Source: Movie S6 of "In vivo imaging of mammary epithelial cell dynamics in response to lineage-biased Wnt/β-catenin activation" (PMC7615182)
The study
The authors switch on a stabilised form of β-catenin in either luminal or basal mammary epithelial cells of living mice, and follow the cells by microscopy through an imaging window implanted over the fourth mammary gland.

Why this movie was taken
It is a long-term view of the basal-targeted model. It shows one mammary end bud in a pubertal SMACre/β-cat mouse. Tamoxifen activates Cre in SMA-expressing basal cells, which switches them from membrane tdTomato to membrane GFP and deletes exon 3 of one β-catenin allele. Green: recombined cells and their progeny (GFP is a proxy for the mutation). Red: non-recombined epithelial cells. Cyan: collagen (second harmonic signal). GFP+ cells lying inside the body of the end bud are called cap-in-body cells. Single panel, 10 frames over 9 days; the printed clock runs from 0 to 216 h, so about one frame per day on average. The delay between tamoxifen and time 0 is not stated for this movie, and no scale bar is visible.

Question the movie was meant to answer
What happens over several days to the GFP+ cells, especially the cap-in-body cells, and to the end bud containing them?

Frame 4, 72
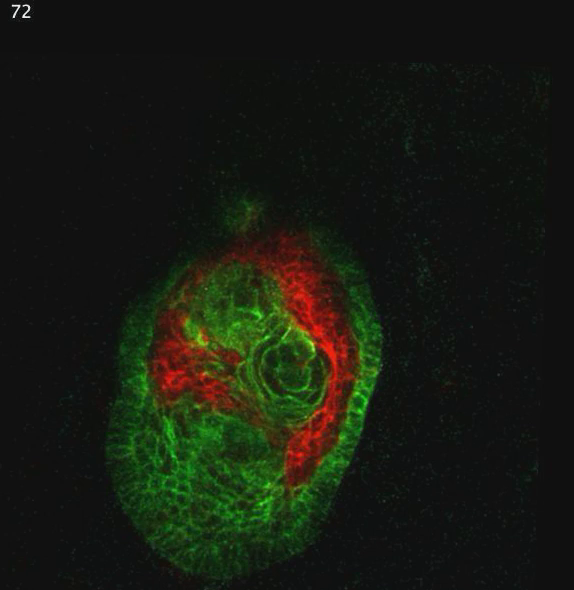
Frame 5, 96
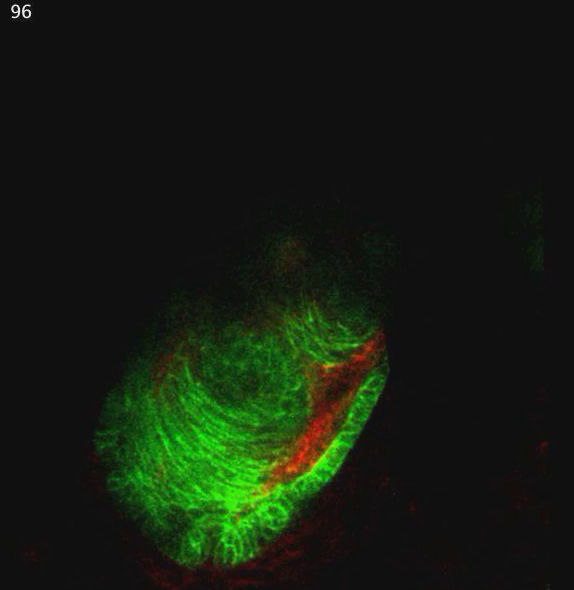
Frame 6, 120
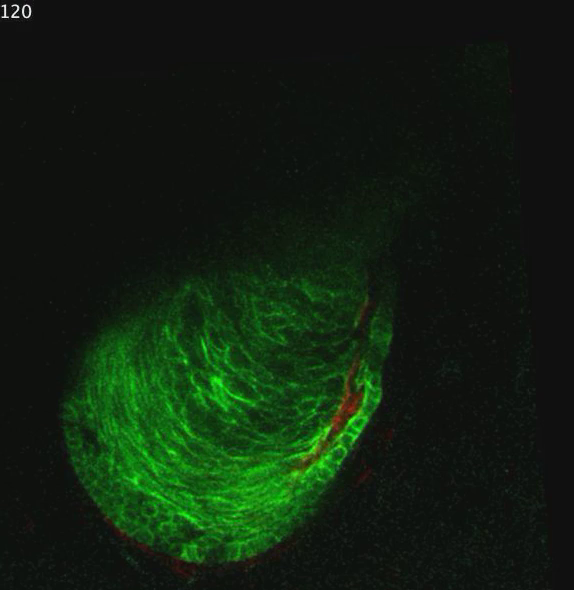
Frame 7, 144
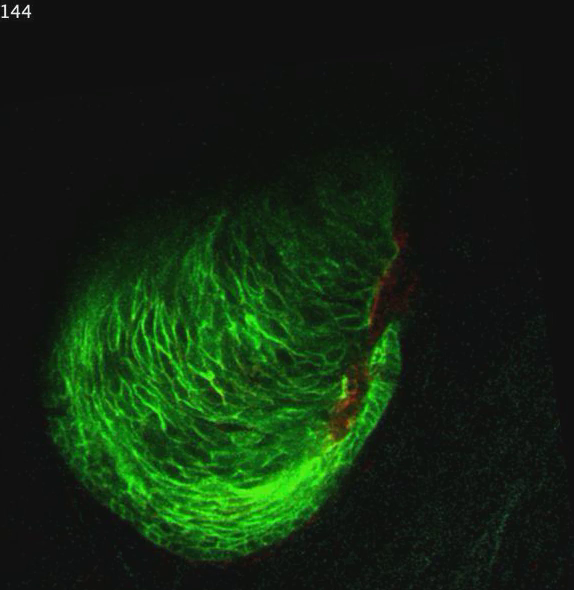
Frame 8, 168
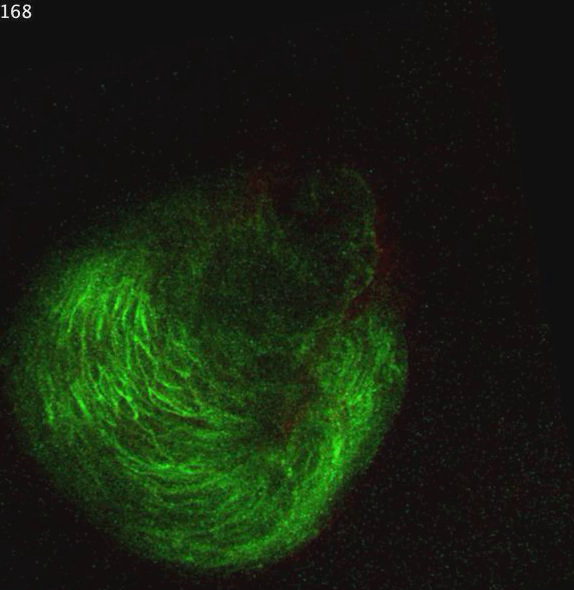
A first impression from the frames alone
Mutant cap cells stay a single row where they touch tdTomato+ body cells and stratify where that contact is missing. Seen: from 96 to 144 h, GFP+ cap cells beside the tdTomato+ wedge or strip remain a neat single row, while the tip, with no tdTomato+ neighbours, holds small polygonal cells several deep and then lamellae. At 48 h, too, the flank beside the body is mainly one tall columnar layer, while the tip midline is deeper. By 168 h, when tdTomato is only a trace, a thick layered band replaces the row. Inference: contact with luminal/body cells may restrain stratification of β-catenin-active basal cells, so mutant basal cells would form whorls only after luminal contact is lost. The cause could run the other way: tdTomato+ cells may survive only where the cap has not stratified.

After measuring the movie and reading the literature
Single-row mutant cells beside red cells: weak rule
In one mouse mammary bud the mutant outer cells form a thin, even row beside the last surviving red cells, but mutant cells also pile up while touching red cells and in one place form a row without them, so contact alone does not explain the layering.

Cause is untested: no stacks, no fine time steps and no perturbation are available, and this is one bud in one plane once a day.

The bud begins as a red, mainly luminal body wrapped by green β-catenin-active cap cells, with green clusters inside. The clusters become whorls, the body shrinks to a wedge on the right flank and then a strip, and layered green cells fill the section. The first reader saw that green cap cells beside the wedge stay in one row while those elsewhere pile up, and proposed that contact with red cells holds layering back.

The row is real. Outside the strip the green layer is 23.5, 22.5 and 27.5 px thick at 96, 120 and 144 h, about one cell. Counting cap arcs by eye, 7 of 9 with red beneath are mainly one row. Without red, 3 of 5 are several deep. So a trend exists, though all arcs come from the same bud and the seven come from two flanks. Automatic depth did not separate the lower-left thick zone from thin ones.

It is not a rule. At the 120 h tip, without red, a single columnar row about 17 px tall lies over lamellae. At 0 and 24 h the upper-left layer is several cells deep on an intact red body. The inner face of the late red strip adjoins layered green cells. Three of three measured whorls have 68-83% of their perimeter on red cells, although whorls are not cap layer. Movie S5 shows stacked mutant cells touching red cells. In the paper, multilayered basal buds sit on red or K8+ cells in Figs 2M and 4I, and a layered green mass lies inside a red K8+ rim in Fig. S6C.

A simpler account fits. The wedge is the last place where the normal plan of cap outside and body inside survives; elsewhere green cells have replaced the body, so cap and whorl adjoin and are read as one stratified cap. Oblique section probably adds to the contrast. This is inferred. Reverse cause, with red cells dying where the cap thickens, cannot be excluded. The 168 h change comes with a dimmer frame and a trace of red.

The paper prints this bud to 96 h (Fig. 2K) and describes nodules, cuboidal cells and buds without testing contact. Luminal restraint of basal cells is known in wild-type prostate and, for multipotency, in mammary gland. What remains new is a weak, cap-specific restraint of mutant layering, for which this movie gives little evidence.

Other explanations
1. Luminal contact restrains stratification (first reader). For: the 7 of 9 versus 1-2 of 5 trend; luminal contact limits basal stem-cell activity in wild-type prostate. Against: upper-left patch at 0-24 h, 3 of 3 whorls, Movie S5 and Figs 2M, 4I and S6C, all with layered mutant cells adjoining red or K8+ cells. As a strict rule it is excluded; as a partial, cap-specific effect 0.1.
2. Reverse cause: red cells survive only where the cap has not thickened. For: tip cap is thick at 48 h as the body there recedes. Against: thick patch over intact body at 0 h. Order not resolved by daily frames. 0.1.
3. Oblique section as main cause. For: single plane; en-face polygonal cells at lower left. Against: the lamellar mass is truly deep. 0.1; likely a contributor in any case.
4. Later or weaker mutation on the right flank; GFP is only a proxy. Untestable here, 0.05.

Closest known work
Nearest opened: PMC7615182, same bud and phenotype; no contact claim. PMC6826291 (opened): luminal contact inhibits basal stem-cell activity in prostate organoids, and luminal ablation raises basal proliferation; same idea, but wild-type prostate and fate, not mutant layering. PMC12271291 (opened, review; passages): luminal ablation or TNF blockade releases mammary basal multipotency; same gland, outcome luminal fate, no β-catenin mutation. PMC4176121 (opened, passages): β-catenin in K5 cells gives basal hyperplasia with squamous areas; no contact test. PMC5769491 (abstract only): mutant keratinocytes change wild-type neighbours, the opposite direction. Left as new: only the untested link between local luminal contact and cap depth.

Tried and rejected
Whole-outline first-lamella depth sat at its 8 px floor; dropped. First two-face script in a check returned zeros through a threshold bug; redone in a check. Tip anisotropy in a check used a wrong edge; redone. In a check the automatic lamella depth at lower left (13 px) and at 144 h (tip 6 px, lower left 15.5 px) did not separate thick from thin regions, so it does not show a thicker cap off contact; only the pictures do. Contour depth has false 8 px values and false red at the 96 h tip, so is qualitative. One frame-3 line (0 peaks, 5 px) failed. No channel has pixels at 250 or more in any frame, but brightness differs between days.

